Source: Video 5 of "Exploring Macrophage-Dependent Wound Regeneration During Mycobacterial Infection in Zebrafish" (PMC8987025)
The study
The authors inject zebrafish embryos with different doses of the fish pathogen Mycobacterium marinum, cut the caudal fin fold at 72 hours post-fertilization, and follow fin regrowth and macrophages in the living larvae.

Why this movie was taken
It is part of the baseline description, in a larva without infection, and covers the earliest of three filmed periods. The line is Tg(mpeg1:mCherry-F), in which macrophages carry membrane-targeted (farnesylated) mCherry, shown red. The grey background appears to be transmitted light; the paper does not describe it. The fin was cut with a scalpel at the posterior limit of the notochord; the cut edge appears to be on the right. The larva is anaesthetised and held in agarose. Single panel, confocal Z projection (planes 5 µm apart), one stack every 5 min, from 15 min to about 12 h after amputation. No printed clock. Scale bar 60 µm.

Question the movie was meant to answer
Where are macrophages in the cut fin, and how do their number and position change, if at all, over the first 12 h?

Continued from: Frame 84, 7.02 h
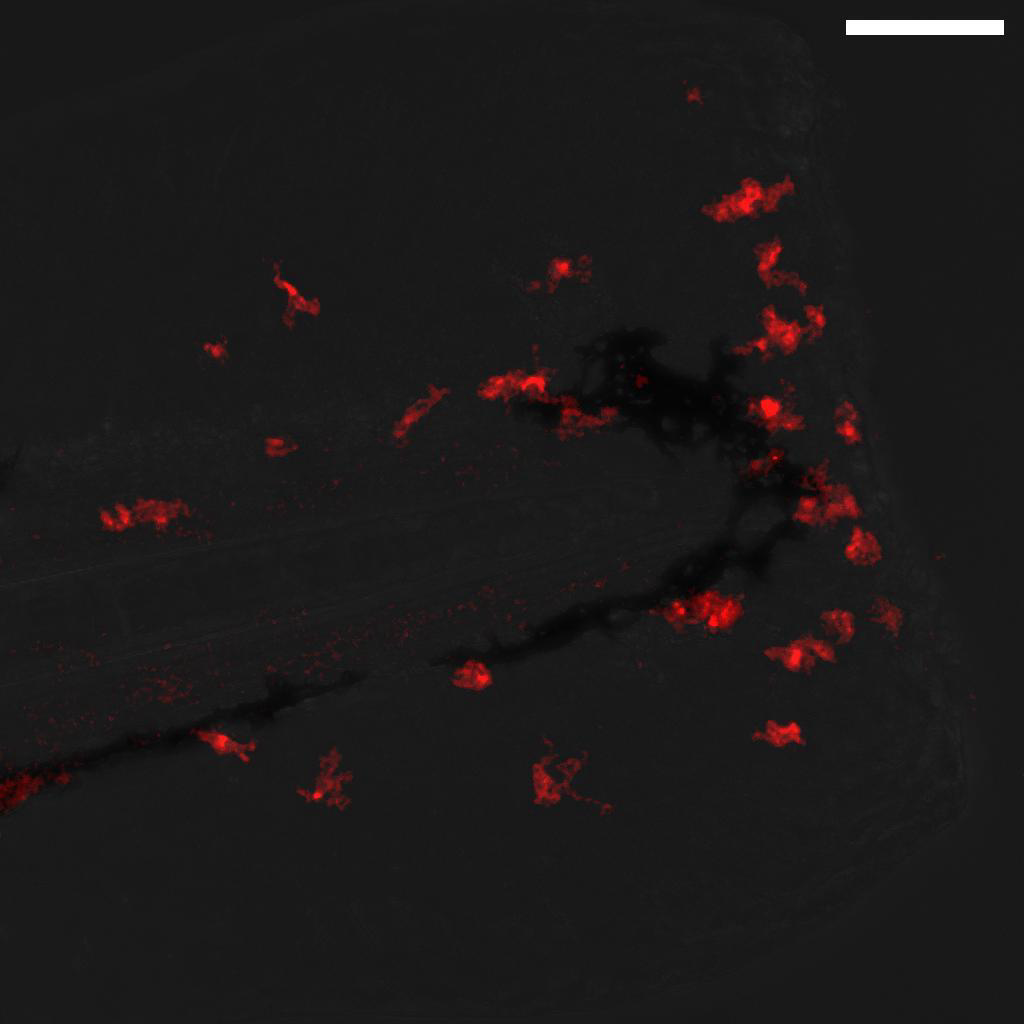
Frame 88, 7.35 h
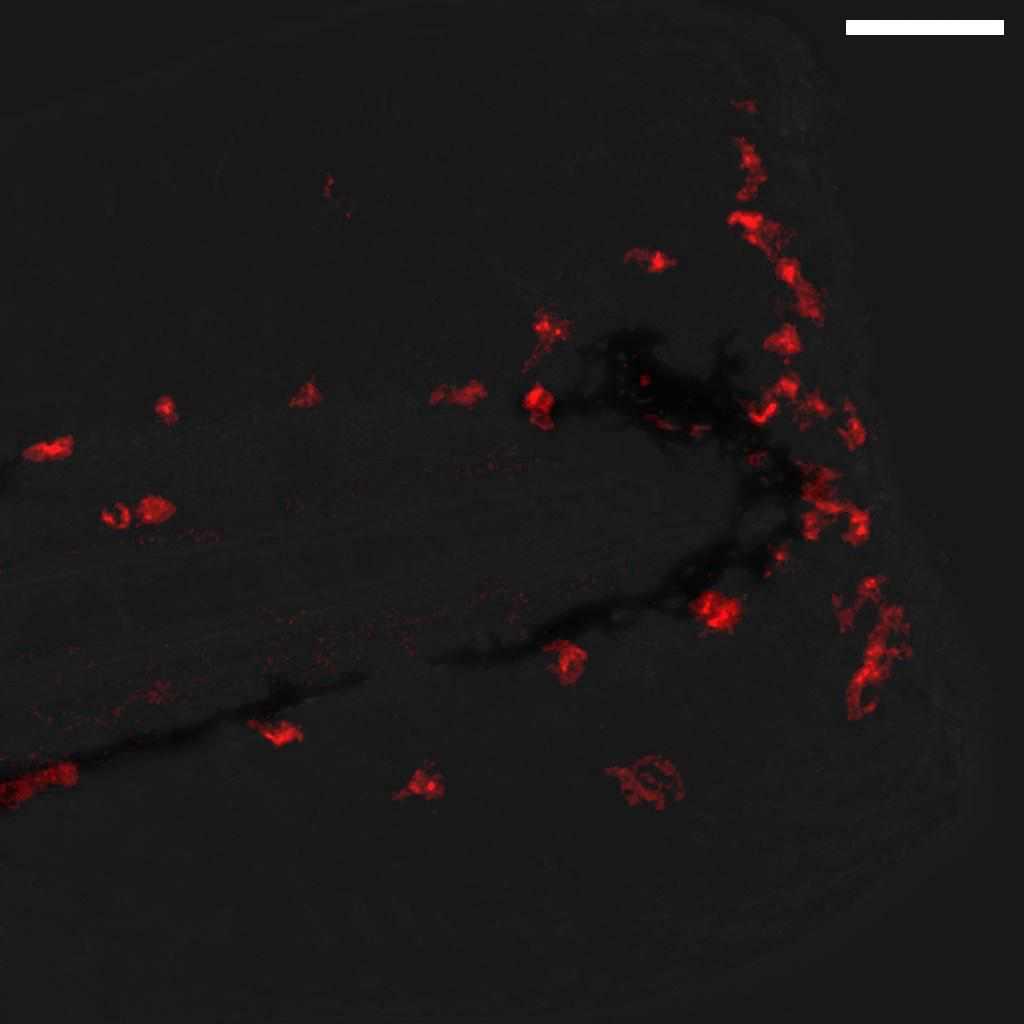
The macrophage arc tightens into a band parallel to the cut, mainly because cells already near the wound move closer and line up. Ventrally, three or four macrophages that had lagged behind the margin advance, the lowest by about 30–35 µm, and form a loose string. Dorsally, the row stretches out and aligns with the edge. Links between neighbours, including one from the tip to the ventral group, form and break within 5–10 min, so the band is probably held by a shared edge cue rather than by stable cell contacts.

Recruitment continues behind it: three ventral macrophages each gain about 35 µm, and others enter along both sides of the trunk. The macrophage paused beside the bright immobile cell apparently slips past it toward the tip. A dim, stretched macrophage slides nearly 40 µm among the dorsal melanophores, so pigment does hide some traffic. Beside it, a macrophage cluster separates into two bodies, more likely touching cells parting than a division.

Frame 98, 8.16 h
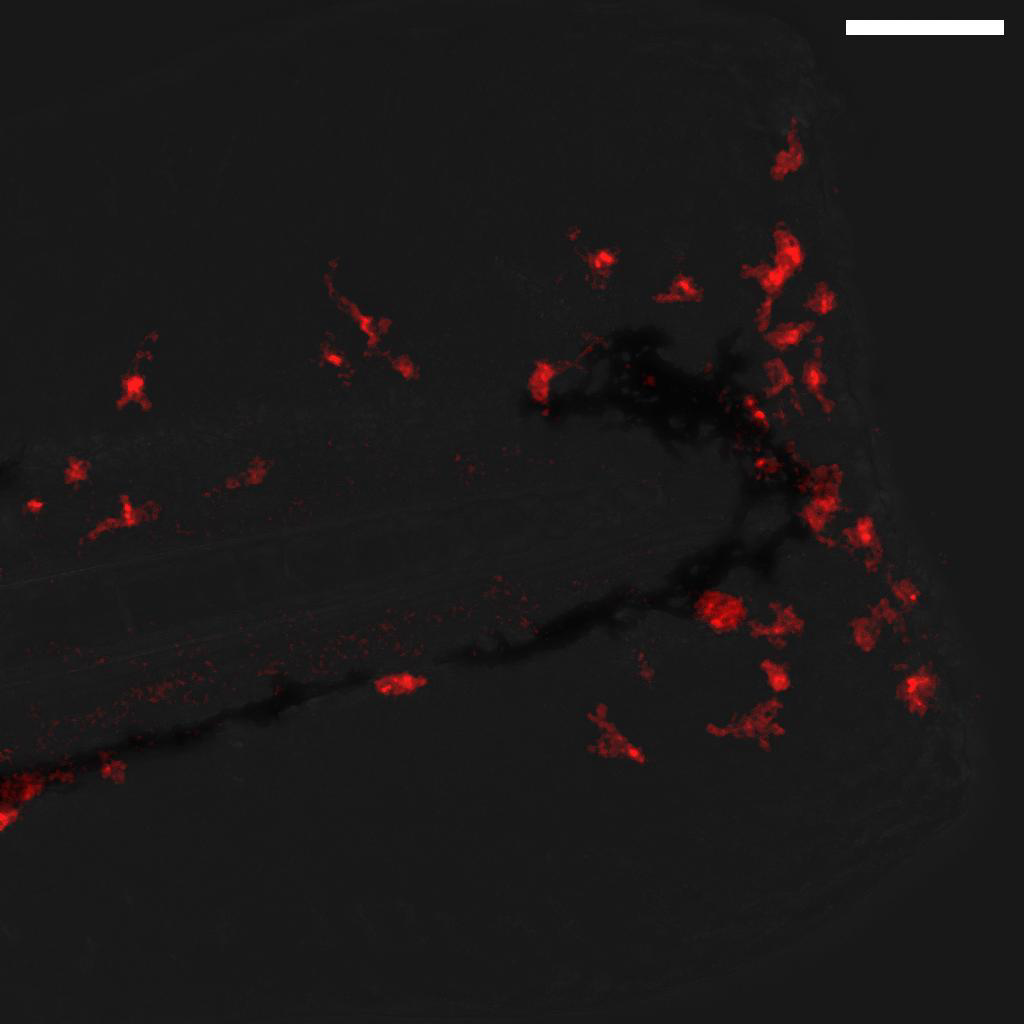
The macrophage arc persists, but its tight alignment breaks up within about 10 min, so the edge cue I proposed holds cells in a zone rather than on a line. Dorsally, the single row bunches, with neighbours joining and parting, and becomes an irregular group two cells deep. Ventrally, the string scatters: one macrophage backs off about 30 µm toward the bright immobile cell, while another settles lower, within roughly 10–15 µm of the margin. A small tip group stays, so local patrolling and retention probably coexist.

Supply is steadier ventrally. One macrophage lingers by the melanophores until about 7.76 h, then slips beneath the immobile cell at nearly 3 µm/min; three others gain roughly 45–75 µm. Dorsal newcomers wander more: one nears the row, then retreats about 20 µm, and another climbs from the trunk into the fold before turning back toward two others. The larger pool behind the wound thus adds few cells to the dorsal edge, perhaps because guidance is weaker there or the area is already occupied.

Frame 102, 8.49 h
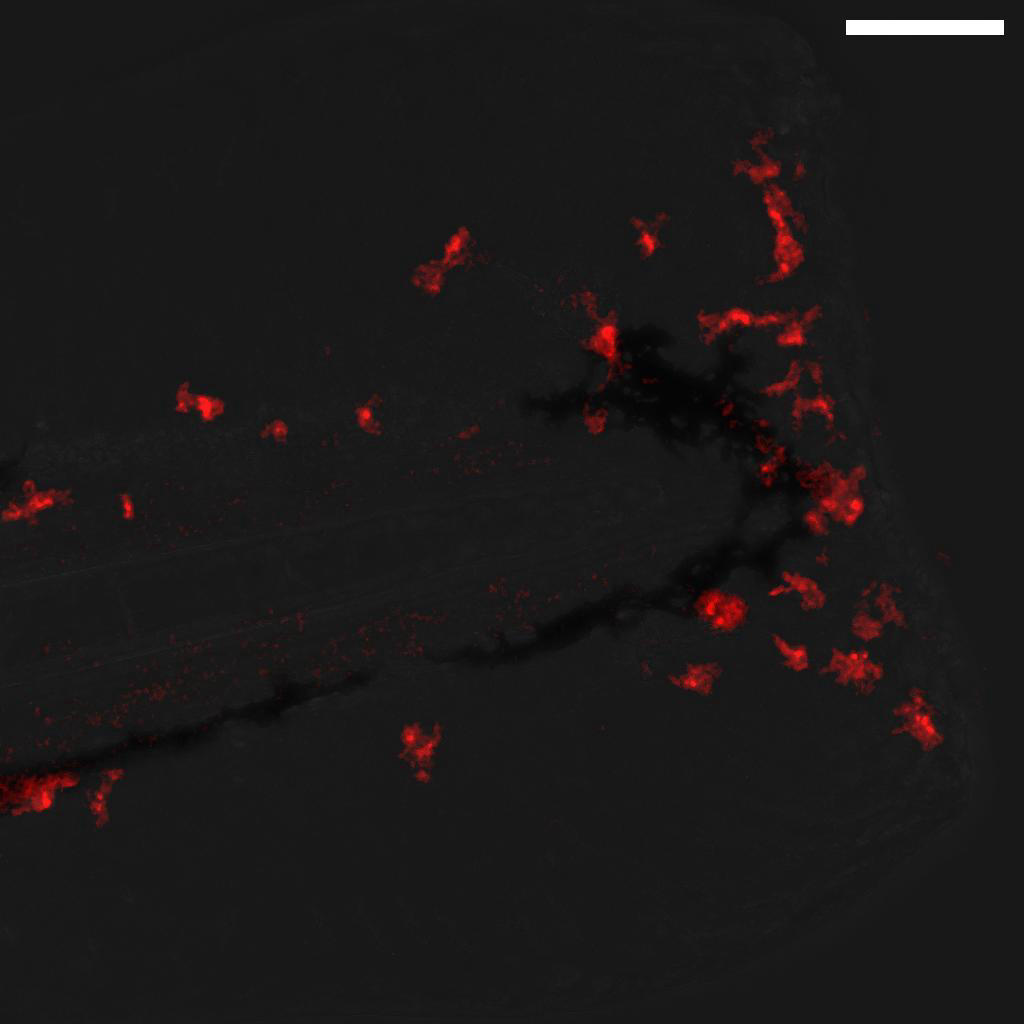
Macrophages show that the dorsal alignment is dynamic: by 8.41 h the irregular group I described as broken up becomes a nearly continuous column, about 90 µm long and parallel to the cut, then parts into separate cells within 5 min. Neighbours at the notochord tip also gather into a compact cluster, while several ventral cells join into a branched string and part. Such brief contacts fit independent cells crowding in one zone better than lasting adhesion or fusion.

Ventral supply continues: one macrophage gains about 40 µm and passes below the bright immobile cell toward the edge group. Another first strays back, then covers about 40 µm in 10 min and ends roughly 10 µm below that immobile cell, without touching it. A third leaves the melanophores sideways into the fold. On its tailward side, a different macrophage presses against the immobile cell at 8.33 h and has moved off by 8.41 h. Dorsally, one cell approaches the column but backs off about 25 µm, and another turns to the pigment, meeting a cell there. Numbers stay near 30, so weak guidance or crowding may still limit dorsal entry.

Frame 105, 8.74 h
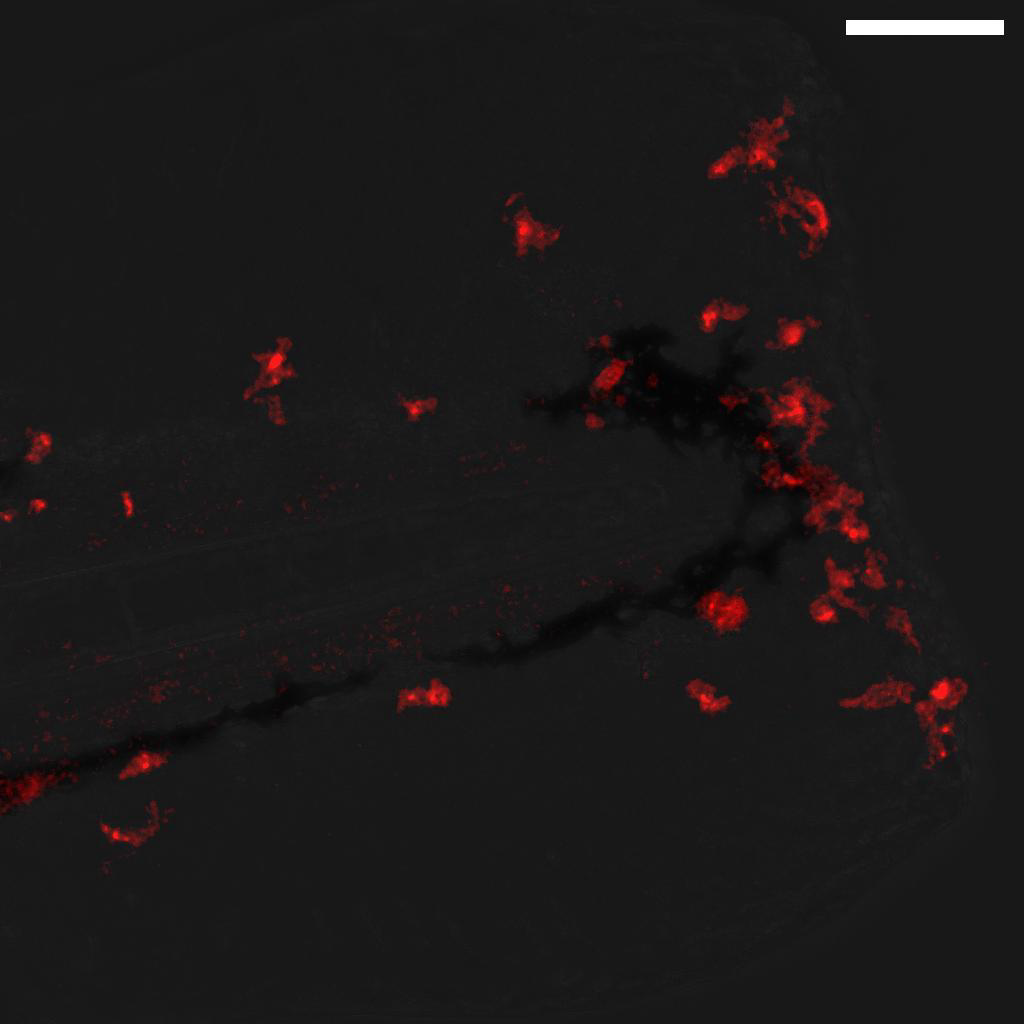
Macrophages still enter the dorsal edge group, so crowding there, which I suggested as a limit, is at most partial. One dorsal fold cell advances tailward at about 2.5 µm/min, covers nearly 40 µm and ends touching the uppermost edge macrophage. Behind it, a pair that briefly pulls apart comes back together and gains about 35 µm. The dorsal column stays broken into separate bodies, one lying close to the margin.

At the notochord tip, the compact macrophage cluster loosens into a string running along the stump toward the ventral group, and two neighbours gather against its dorsal end. This fits cells being held in a zone while they search within it. Ventrally, two macrophages end in contact close to the margin.

Supply is uneven: one macrophage gains about 40 µm along the ventral melanophores, while another ahead of it drifts back to the pigment without advancing. The bright immobile cell stays put, and numbers remain near 30.

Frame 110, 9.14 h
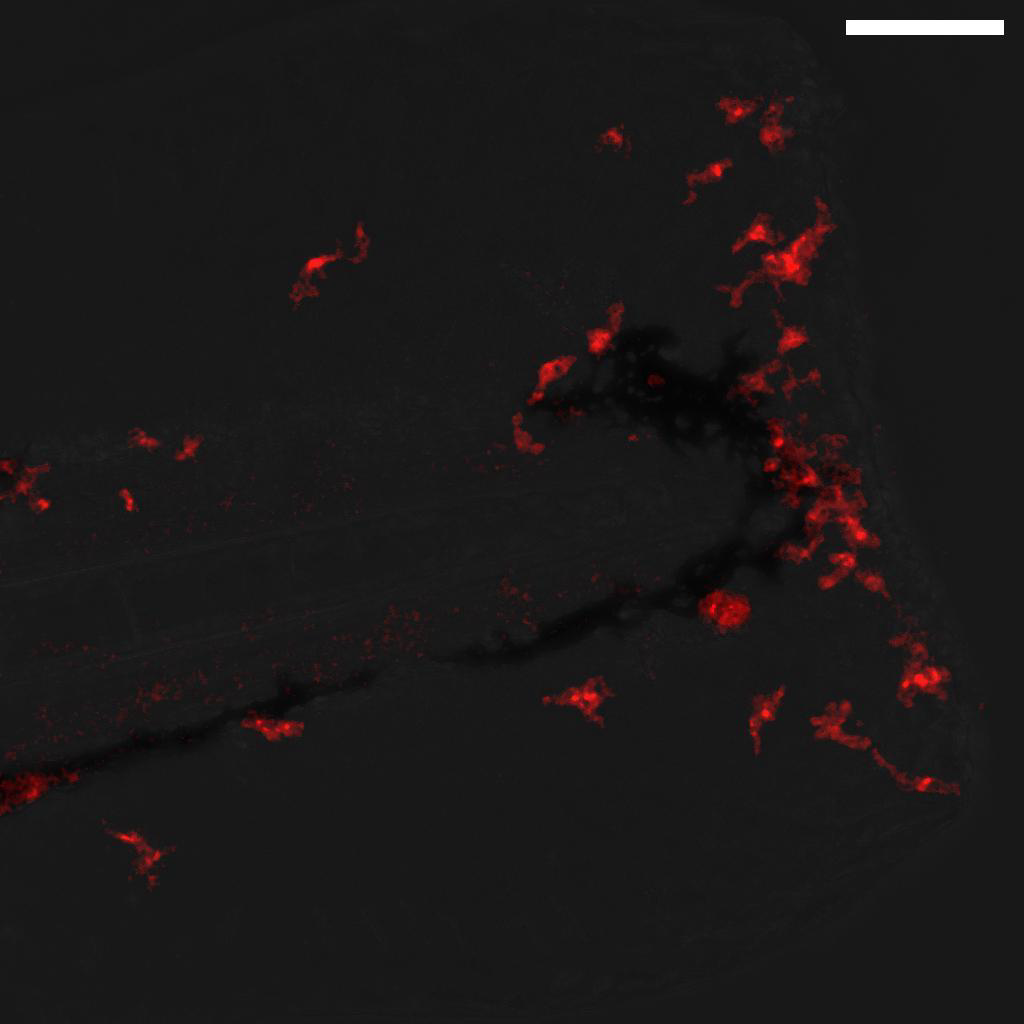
Macrophages keep flowing in ventrally, while dorsally they spread in several directions, so the wound does not steer every cell equally. Two ventral macrophages gain about 50–60 µm at 2–2.5 µm/min; one ahead of them advances until about 8.98 h, then turns back.

The dorsal pair I saw rejoin now separates: one macrophage crosses about 50 µm to the melanophores and the other climbs away from them. Further forward, two touching bodies part, one crawling some 45 µm into the fold and the other retreating about 35 µm headward. A trunk macrophage also reaches the pigment, where a resident extends a roughly 45 µm process toward the trunk, then withdraws it. This fits weak guidance plus local searching.

At the tip, ventral neighbours pull back into a dense cluster, opening a gap along the cut. Beyond the gap, a macrophage moves down the ventral margin, extending that side's coverage. Dorsal edge cells merge into a column, then split into several bodies. Numbers stay near 30.

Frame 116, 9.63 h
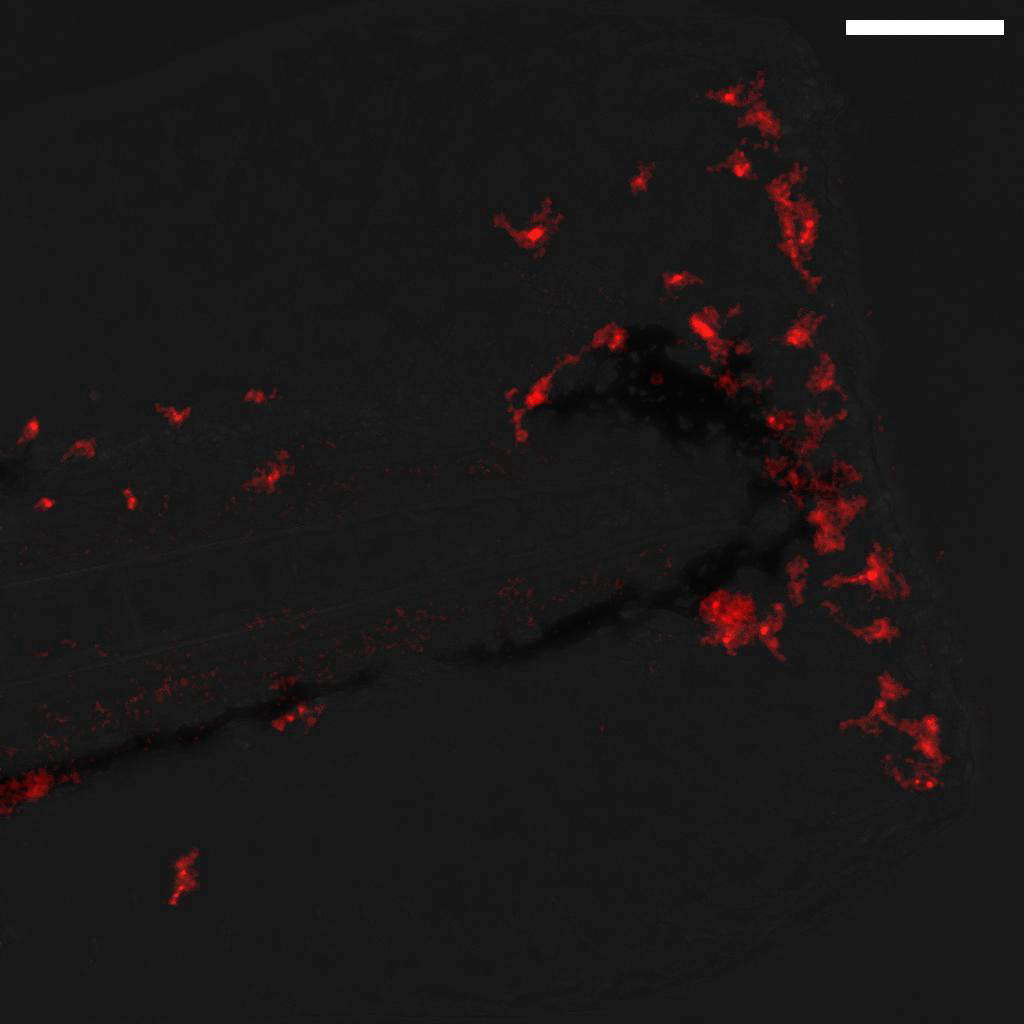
Macrophages at the wound keep exchanging places while the ventral supply thins, so local redistribution now matters more there than fresh arrivals. Ventrally, one macrophage travels about 60 µm to the bright immobile cell by 9.55 h and then overlaps its flank; another turns about 30 µm dorsally, back to its tailward side. The fold behind them is left nearly empty, with two rear cells making little headway. These visits could reflect a local cue or simple collision; overlap does not show fusion or engulfment.

Tip macrophages spread down the cut and largely refill the gap I described, while those at the ventral margin draw together. Dorsally, a macrophage advances nearly 80 µm through the fold, pausing around 9.4 h, but one or two leave the edge column and move about 30–45 µm headward to the melanophores. Retention therefore remains reversible. On the dorsal trunk, one cell gains about 30 µm and another appears at 9.39 h without a clear entry path, perhaps from another depth.

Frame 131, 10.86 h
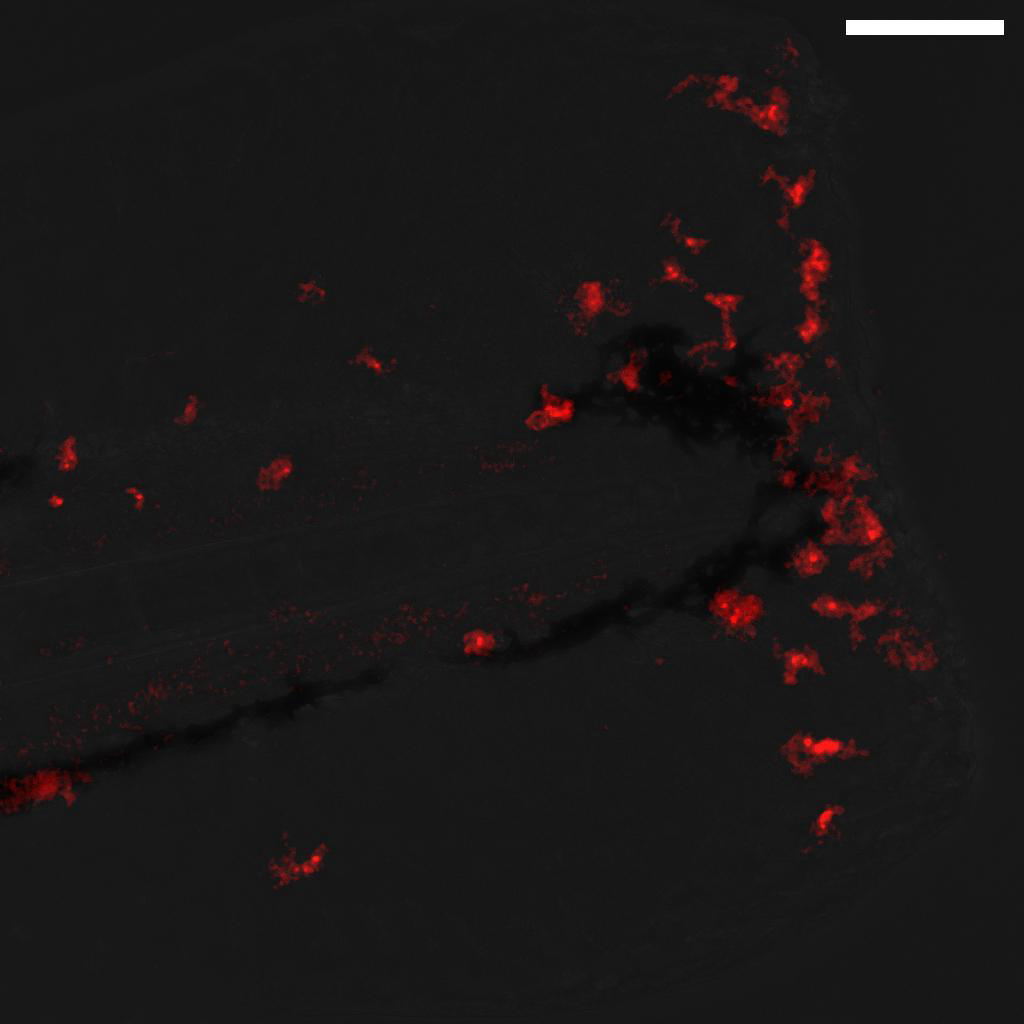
Macrophages still hold a wound-side arc from the dorsal fold past the notochord tip, but ventrally it loosens, so retention there is weaker or patrolling wider. Cells that had sat near the lower margin pull back, one to roughly 40–50 µm away; from about 10.20 h, another apparently roams the lower fold, doubling back toward the cut before turning away again. Higher up, a macrophage remains about 10–15 µm from the margin, and the tip stays crowded.

Ventral supply has not stopped. The two rear cells touch at about 10.04 h and part; one then crawls some 65–70 µm along the melanophores at about 2.3 µm/min before slowing, while the other lingers in the fold. The visitor overlapping the bright immobile macrophage separates by 9.88 h, arguing against fusion or complete engulfment.

Dorsally, two pigment-associated macrophages remain linked by a long process until about 10.20 h, then part as one becomes compact. Several trunk cells scarcely move and may be residents. Numbers stay near 30, suggesting a plateau with continuing exchange.

